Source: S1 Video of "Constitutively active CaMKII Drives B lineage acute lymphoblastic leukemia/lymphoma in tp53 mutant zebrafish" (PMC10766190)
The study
The authors made a stable zebrafish line in which the rag2 promoter drives a constitutively active (T287D) human CaMKII, fused to EGFP, in lymphocytes. They examine lymphocytes in these fish with normal tp53 and in fish that also carry a tp53 mutation (M214K).

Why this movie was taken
It shows EGFP-positive cells in the caudal fin of a living rag2:EGFP-CA-CaMKII fish without the tp53 mutation, as the comparison for a second movie of a tp53 mutant fish carrying the same transgene. Adult fish were briefly anaesthetised and imaged by epifluorescence on a stereomicroscope at 20 frames per second. There is a single panel, shown in grey; bright signal is EGFP fluorescence, meant to mark lymphocytes expressing the transgene, although the paper does not say what each bright spot or band is. There is no printed clock or scale bar, and the fish's exact age is not given. The file has 199 frames; whether it plays at the recorded speed is not stated.

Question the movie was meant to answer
What EGFP-positive cells can be seen in the caudal fin of this fish, how many are there, and do they move?

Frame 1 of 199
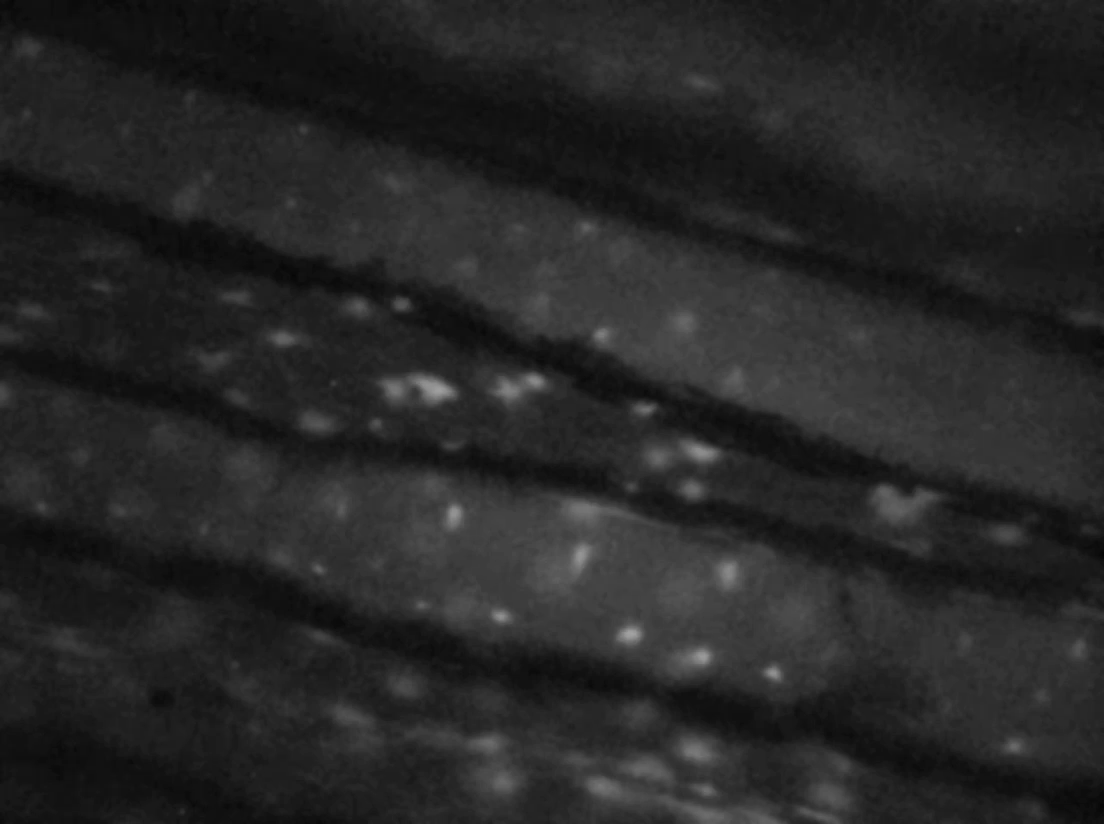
The caudal fin is a thin fan of bony rays joined by soft inter-ray tissue, covered by epidermis and supplied by arteries and veins that run along the rays. Here the broad, evenly glowing bands are probably rays, with bone and skin adding autofluorescence, and the dimmer strip between them is probably inter-ray tissue. The dark borders may be pigment or ray edges.

In zebrafish, rag2 is active in immature lymphocytes rearranging their receptor genes, mainly in thymus and kidney marrow. EGFP-positive cells in the fin would therefore most likely have arrived through blood or tissue. Their T287D CaMKII mimics autophosphorylation and so signals without sustained calcium/calmodulin. Normal tp53 can still arrest or kill stressed cells, and this fish provides the baseline for the mutant.

At this moment the fin holds dozens of scattered signals rather than a confluent mass. Compact spots lie over the lower ray, and irregular, brighter groups in the inter-ray strip could be several lymphocytes touching. Some signals may instead be autofluorescent pigment cells, and blurred ones probably lie at other depths, so an exact count is unsafe. One frame cannot separate resident cells from circulating ones. At 20 frames per second, cells carried by blood should shift within a frame or two, whereas fin T cells crawling at a reported 25–45 µm per minute (PMC13405546) would cover only about one cell width in ten seconds.

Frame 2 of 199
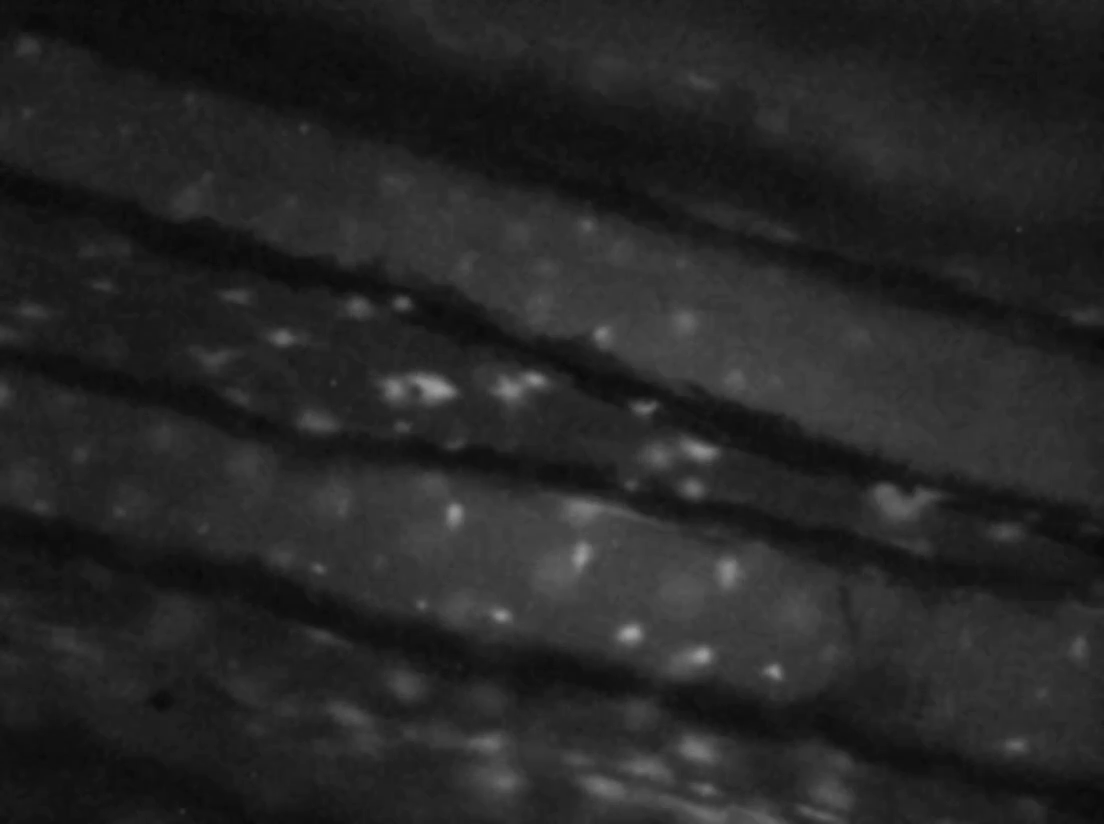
One small EGFP-bright body in the inter-ray strip is probably being carried by blood. Below the brightest cluster, it appears about two of its own widths further along the strip, parallel to the neighbouring ray edge, while the surrounding signals hold their positions. That rules out a shift of the whole fin. If the file plays at the recorded speed, the step took about 0.05 s, far too fast for crawling. A circulating lymphocyte in a small vessel would fit, although the vessel wall is not visible, and one spot fading as another comes into view remains possible. The next frames should show whether it continues along the same path.

The clusters and the compact spots over the lower ray do not visibly move. They could be lymphocytes lodged in tissue, cells adhering to vessel walls, or autofluorescent pigment cells; this interval is too short to separate these or to detect crawling.

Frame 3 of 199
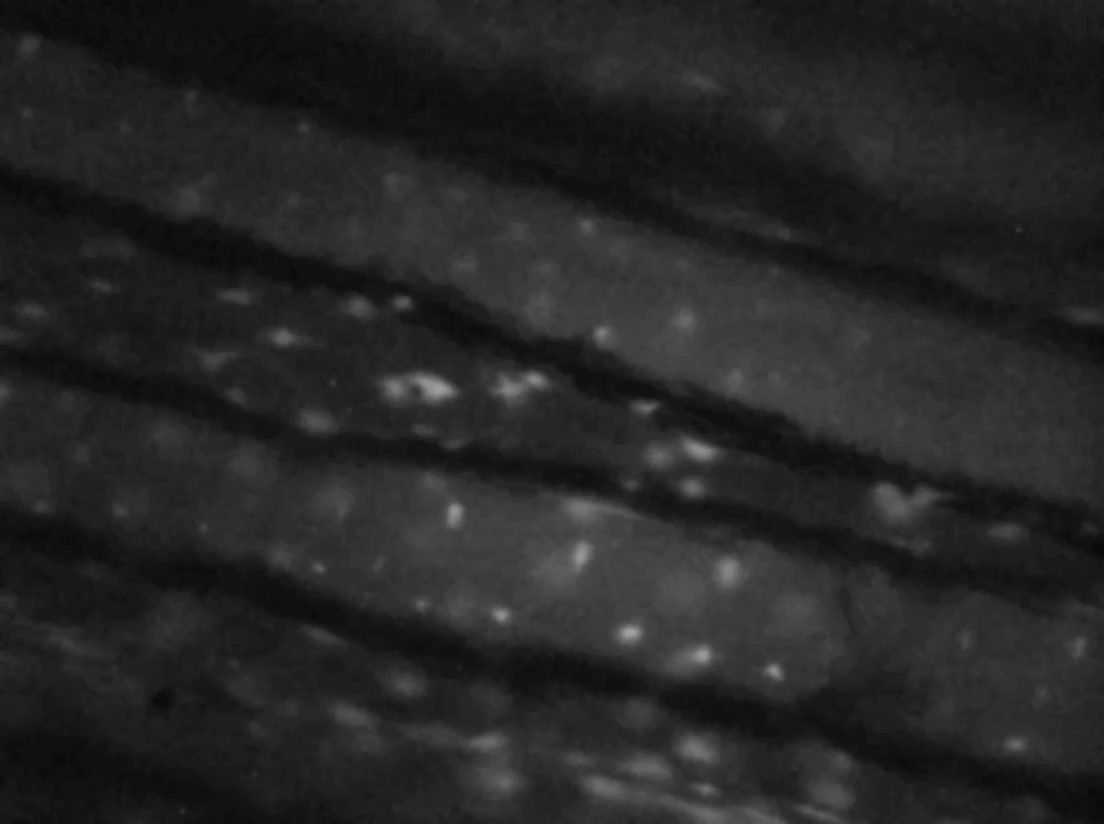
The small EGFP-bright body below the brightest cluster has taken a second step in the same direction, which strengthens the case that blood is carrying it. It now lies roughly one and a half more of its own widths along the inter-ray strip, still parallel to the ray edge. It also looks fainter and drawn out along its path, as expected if it moved during the exposure, although a slight change in depth could also dim it. Two successive steps along one line make the alternative of one spot fading while another appears less likely.

If this is a lymphocyte about 5–8 µm across and playback is at recorded speed, it is travelling at roughly 200–300 µm/s. T cells crawling through the connective tissue of zebrafish fins average only about 25–45 µm per minute (PMC13405546), so flow in a small vessel is the likelier driver.

The neighbouring clusters and the compact signals over the lower ray hold their positions, so the stream is not carrying them.

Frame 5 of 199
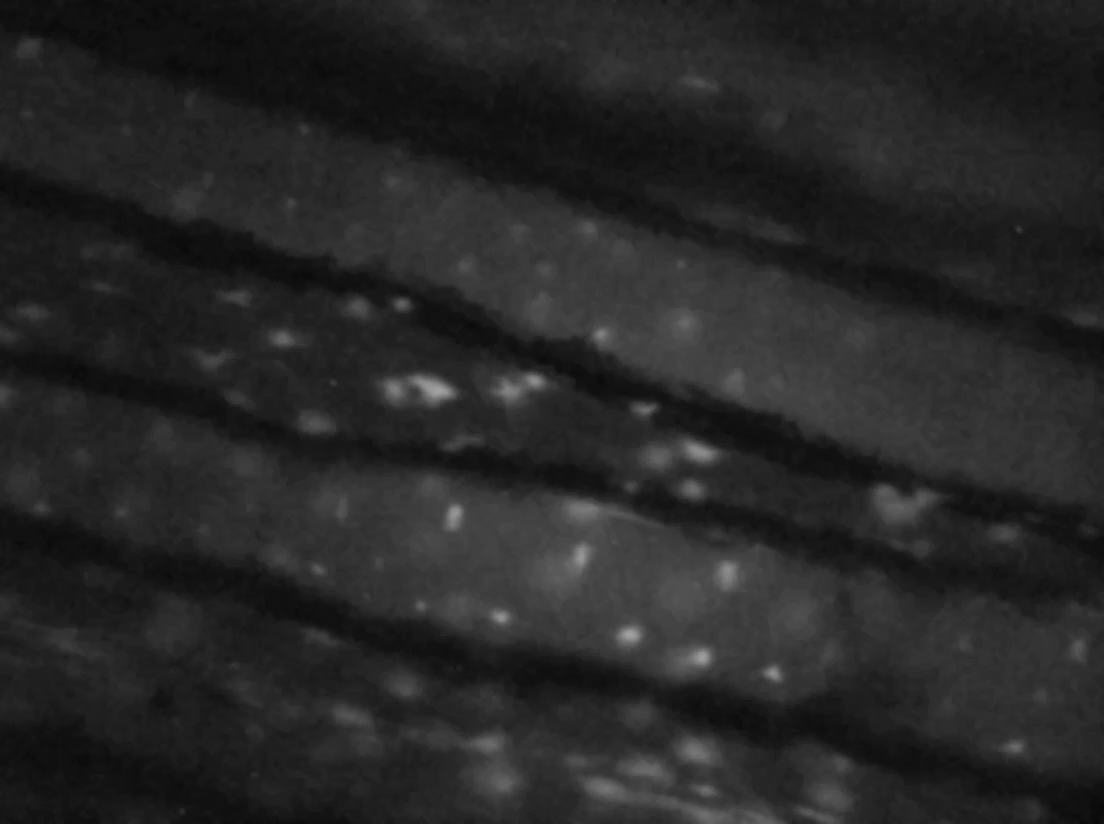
The small EGFP-bright body is probably still being carried along the inter-ray strip. It has left its place below the brightest cluster and, over two frames, advanced the same way until it overlaps an elongated, dimmer signal beside the ray edge. From here its outline can't be separated from that signal, so the frames don't show whether it is passing over it, slowing or lodging there. A lymphocyte following a small vessel along the ray would fit this path; its drawn-out shape could reflect motion during exposure or simply the overlap.

The larger inter-ray groups and the compact signals over the lower ray keep their spacing. Their very slight shared shift is probably movement of the fin rather than cell migration. At recorded speed only about 0.1 s has passed, so these could still be slow crawlers, adherent lymphocytes or autofluorescent pigment cells. Some faint signals over the upper ray change brightness, but without a traceable path they aren't evidence of more circulating cells.

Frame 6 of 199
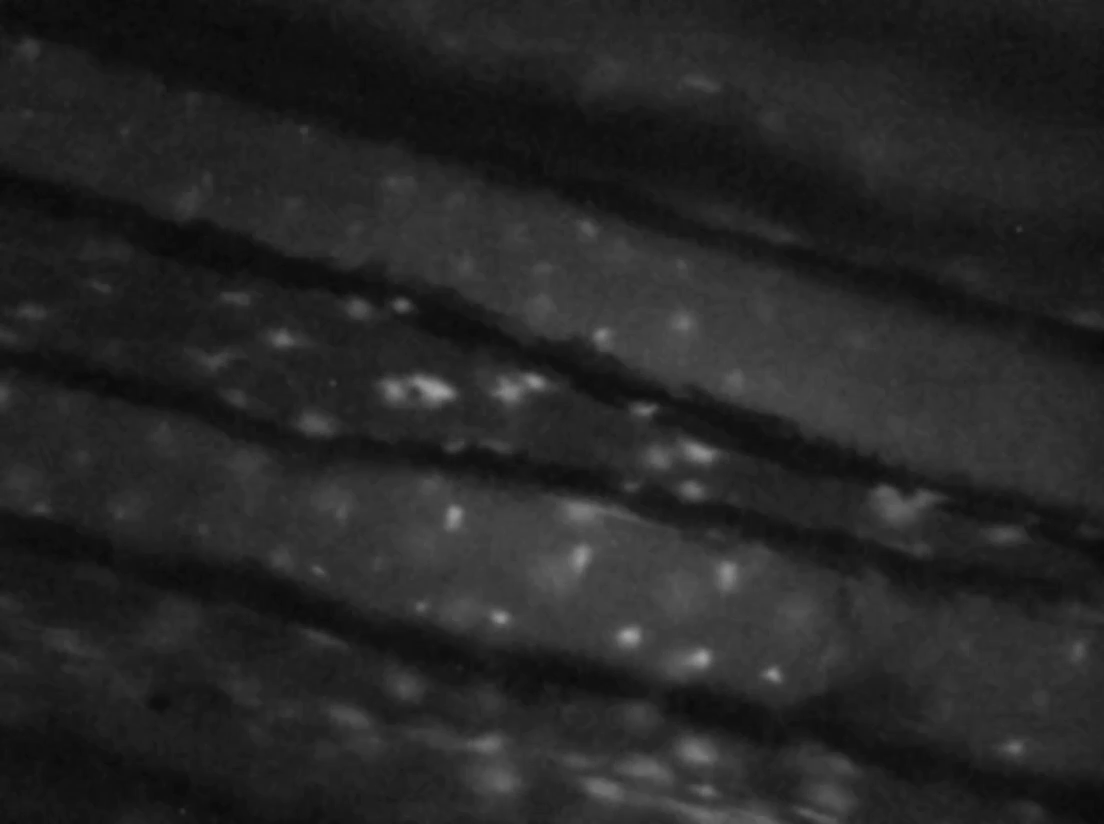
The small EGFP-bright body has probably passed the dim signal beside the ray edge rather than lodging there. The merged, elongated signal of the previous frame has now resolved into two: a faint spot that stays near the overlap site, and a faint, drawn-out one several body widths beyond it, where nothing stood out before. The moving one has advanced about two of its own widths since the previous frame and continues the earlier path, parallel to the ray edge, without slowing. This favours blood carrying a lymphocyte through a small vessel over one captured by the vessel wall, which would have stopped or slowed sharply. Its identity across the overlap is inferred, and its low brightness could reflect motion during exposure, a deeper course or cover by the dark border.

The inter-ray clusters and compact signals over the lower ray keep their positions. Several weak signals over both rays change in sharpness without a traceable path, so they add no clear second circulating cell.

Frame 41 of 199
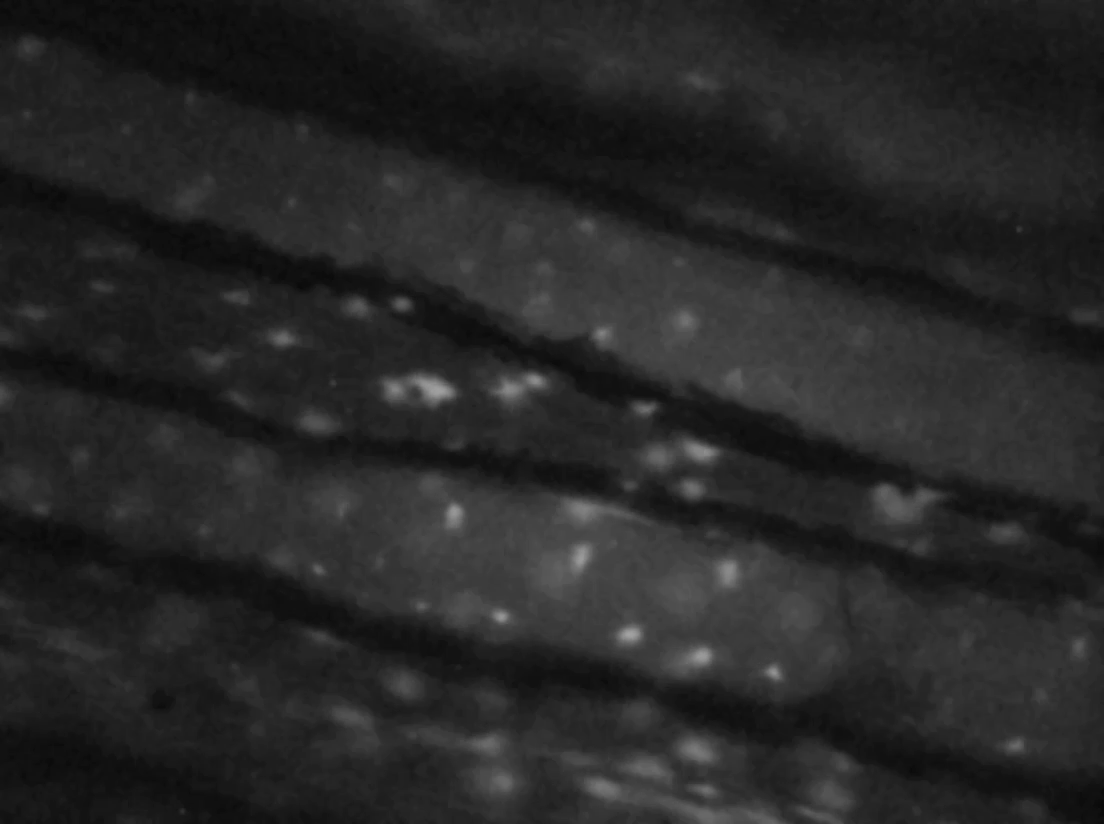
Blood has probably carried the small body right out of view along the inter-ray strip. After passing the dim spot it stayed traceable in nearly every frame until about frame 37, always in the same direction: past the middle inter-ray group, just beneath the lobed group, and on along the ray edge. It covered about 1.7 of its own widths per frame on average, or some 170–280 µm/s for a 5–8 µm lymphocyte at recorded speed. Near the middle group it slowed to just under one width per frame and looked round and bright, then sped up to about three and looked drawn out, so its dimming was mostly motion. A pulse of flow or a wider stretch of vessel could cause the slowing. It lodged nowhere.

The inter-ray clusters and compact signals over the lower ray keep the same arrangement for about 1.75 s at recorded speed. That argues against these bodies riding in the stream or rolling along vessel walls; rolling leukocytes in mammalian venules often cover tens of micrometres per second. Firm adhesion, residence in tissue and autofluorescent pigment cells remain possible, as does crawling, which at the speed reported for fin T cells would amount to only about 1 µm.

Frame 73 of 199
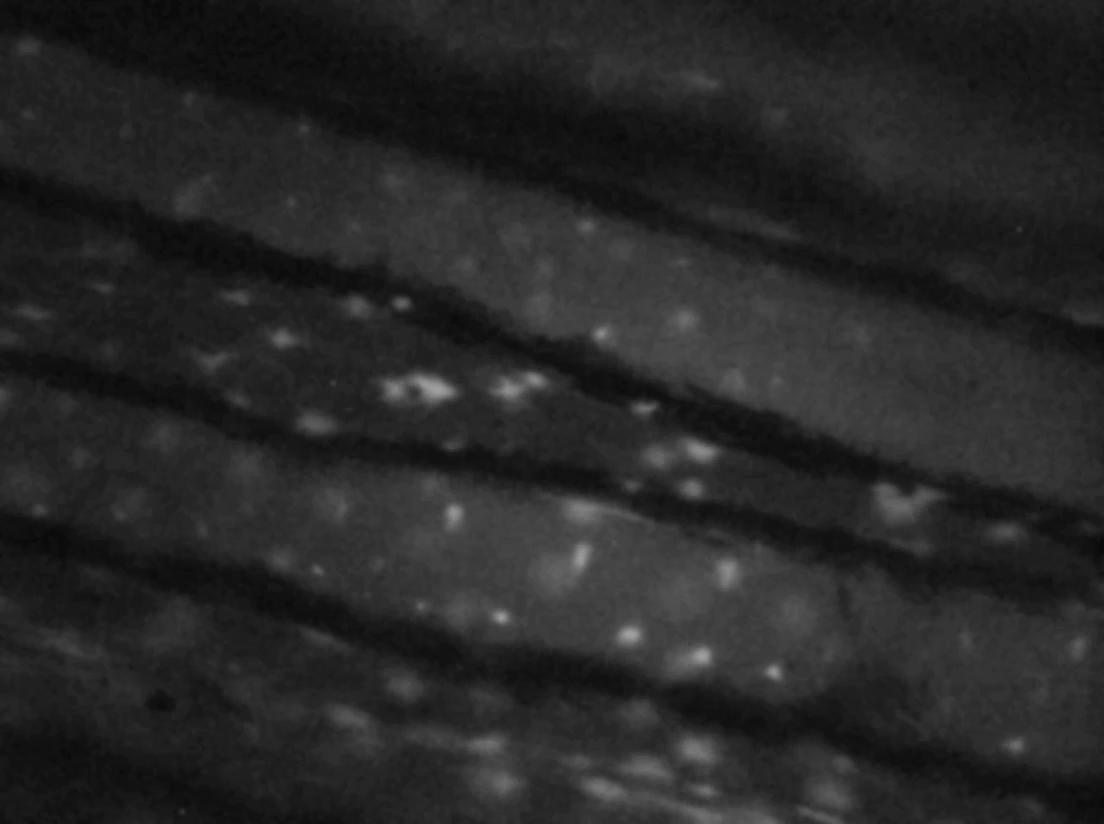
Blood is probably carrying another lymphocyte through the inter-ray strip, which makes the first body's transit part of continuing traffic. This one came into view at about frame 50 beside the edge of the upper ray, well away from the first body's line. It ran along the strip in the same direction, passed below the paired clusters' upper side and through the middle group, and reached the edge of the large lobed group at frame 71. Its separate course suggests a second small vessel, perhaps the vein flanking the upper ray. It averaged about two and a half body widths per frame, or some 250–400 µm/s for a lymphocyte-sized cell at recorded speed, so flow again fits better than crawling. Its last steps shortened to about one width; pulsing flow or a bend in depth could do that. It is no longer distinct here, and passage beneath the group, loss of focus and capture can't yet be separated.

The inter-ray groups and compact signals over the lower ray keep their arrangement about 3.6 s into the movie. That fits lodged or adherent lymphocytes, but also pigment cells, so the stationary signals still can't all be counted as lymphocytes.

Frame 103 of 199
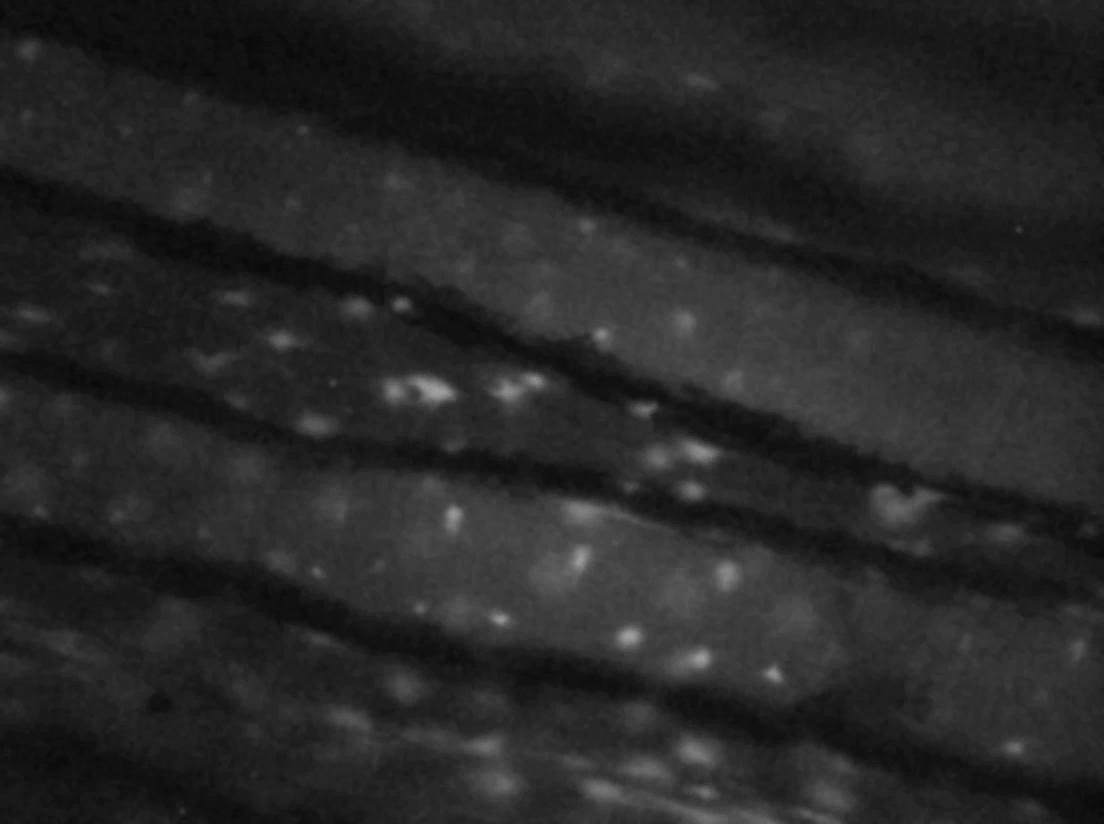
Blood has probably carried the second lymphocyte past the lobed group, and a third has joined the traffic. The second body reappeared on the far side of the group at frame 75 and ran out of view by about frame 82, which favours passage over capture.

The third is fainter and took a different route. At about frames 89–91 it crossed the lower ray, passing a compact spot at nearly two body widths per frame, faded under the dark border, and emerged in the inter-ray strip at frame 94. From there it followed the first body's line and is now just beyond the lobed group. A small vessel crossing the ray and draining into the one along its edge would explain the turn, although no vessel wall is visible and the link across the dark border is inferred.

The inter-ray clusters and compact signals over the lower ray keep their spacing, apart from a very slight shared drift that is probably the whole fin moving. After about 5 s at recorded speed, circulating cells pass one at a time while nearly all visible signals stay put. Persistence alone can't separate lodged lymphocytes from pigment cells, so this is not yet a lymphocyte count.

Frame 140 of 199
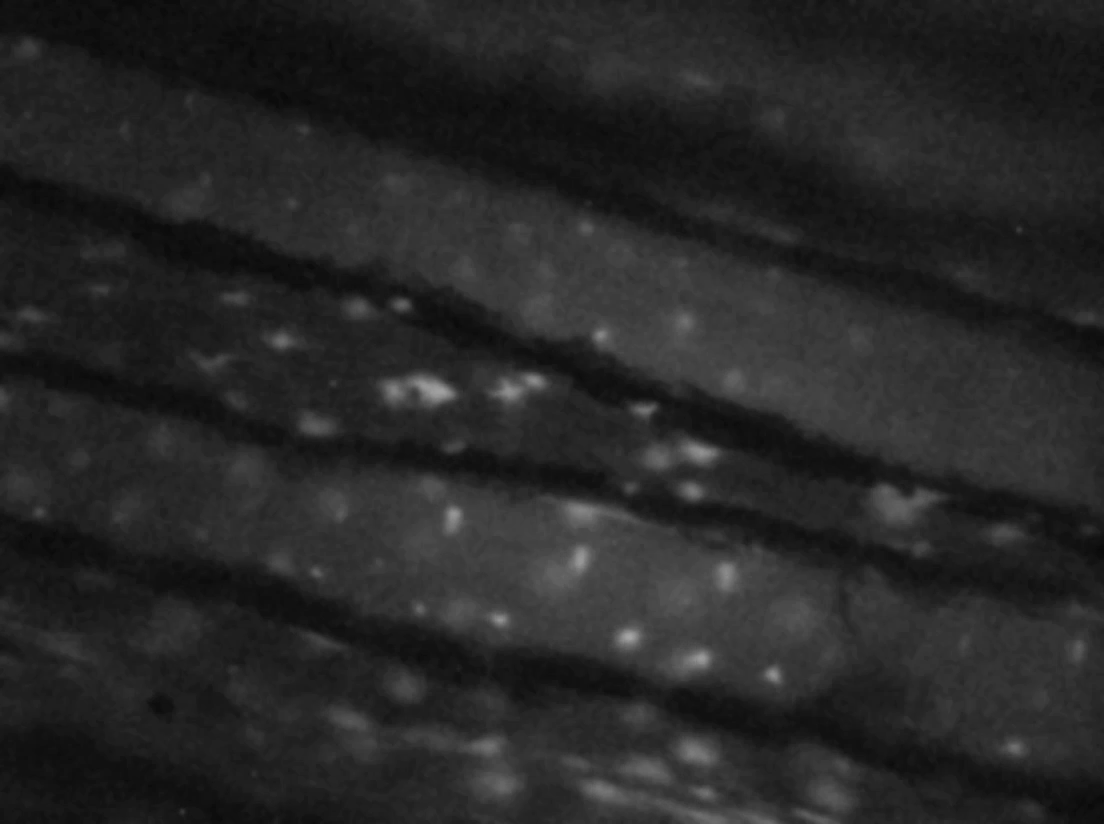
The third moving body has probably been carried out of the strip by blood: its faint trace continued along the first body's line and left view at about frame 108. For the next 1.6 s at recorded speed no new body can be followed along the inter-ray strip or over the lower ray, so EGFP-positive cells pass intermittently rather than as a steady stream. A weak signal in the tissue beyond the lower ray shifted along the fin in the same direction at about frames 123–133; it may be another carried cell, but it is too faint to be sure.

The paired inter-ray clusters, the lobed group and the compact signals over the lower ray keep their spacing at about 7 s. None of the passing bodies has left an obvious added cell.

A thin dark line crosses the lower ray, fixed in place since early in the movie. It is probably a joint between two bony segments, which strengthens the reading of the broad bands as rays; a fine vessel or skin fold is possible. Its sharpness varies slightly, more likely through focus than growth.

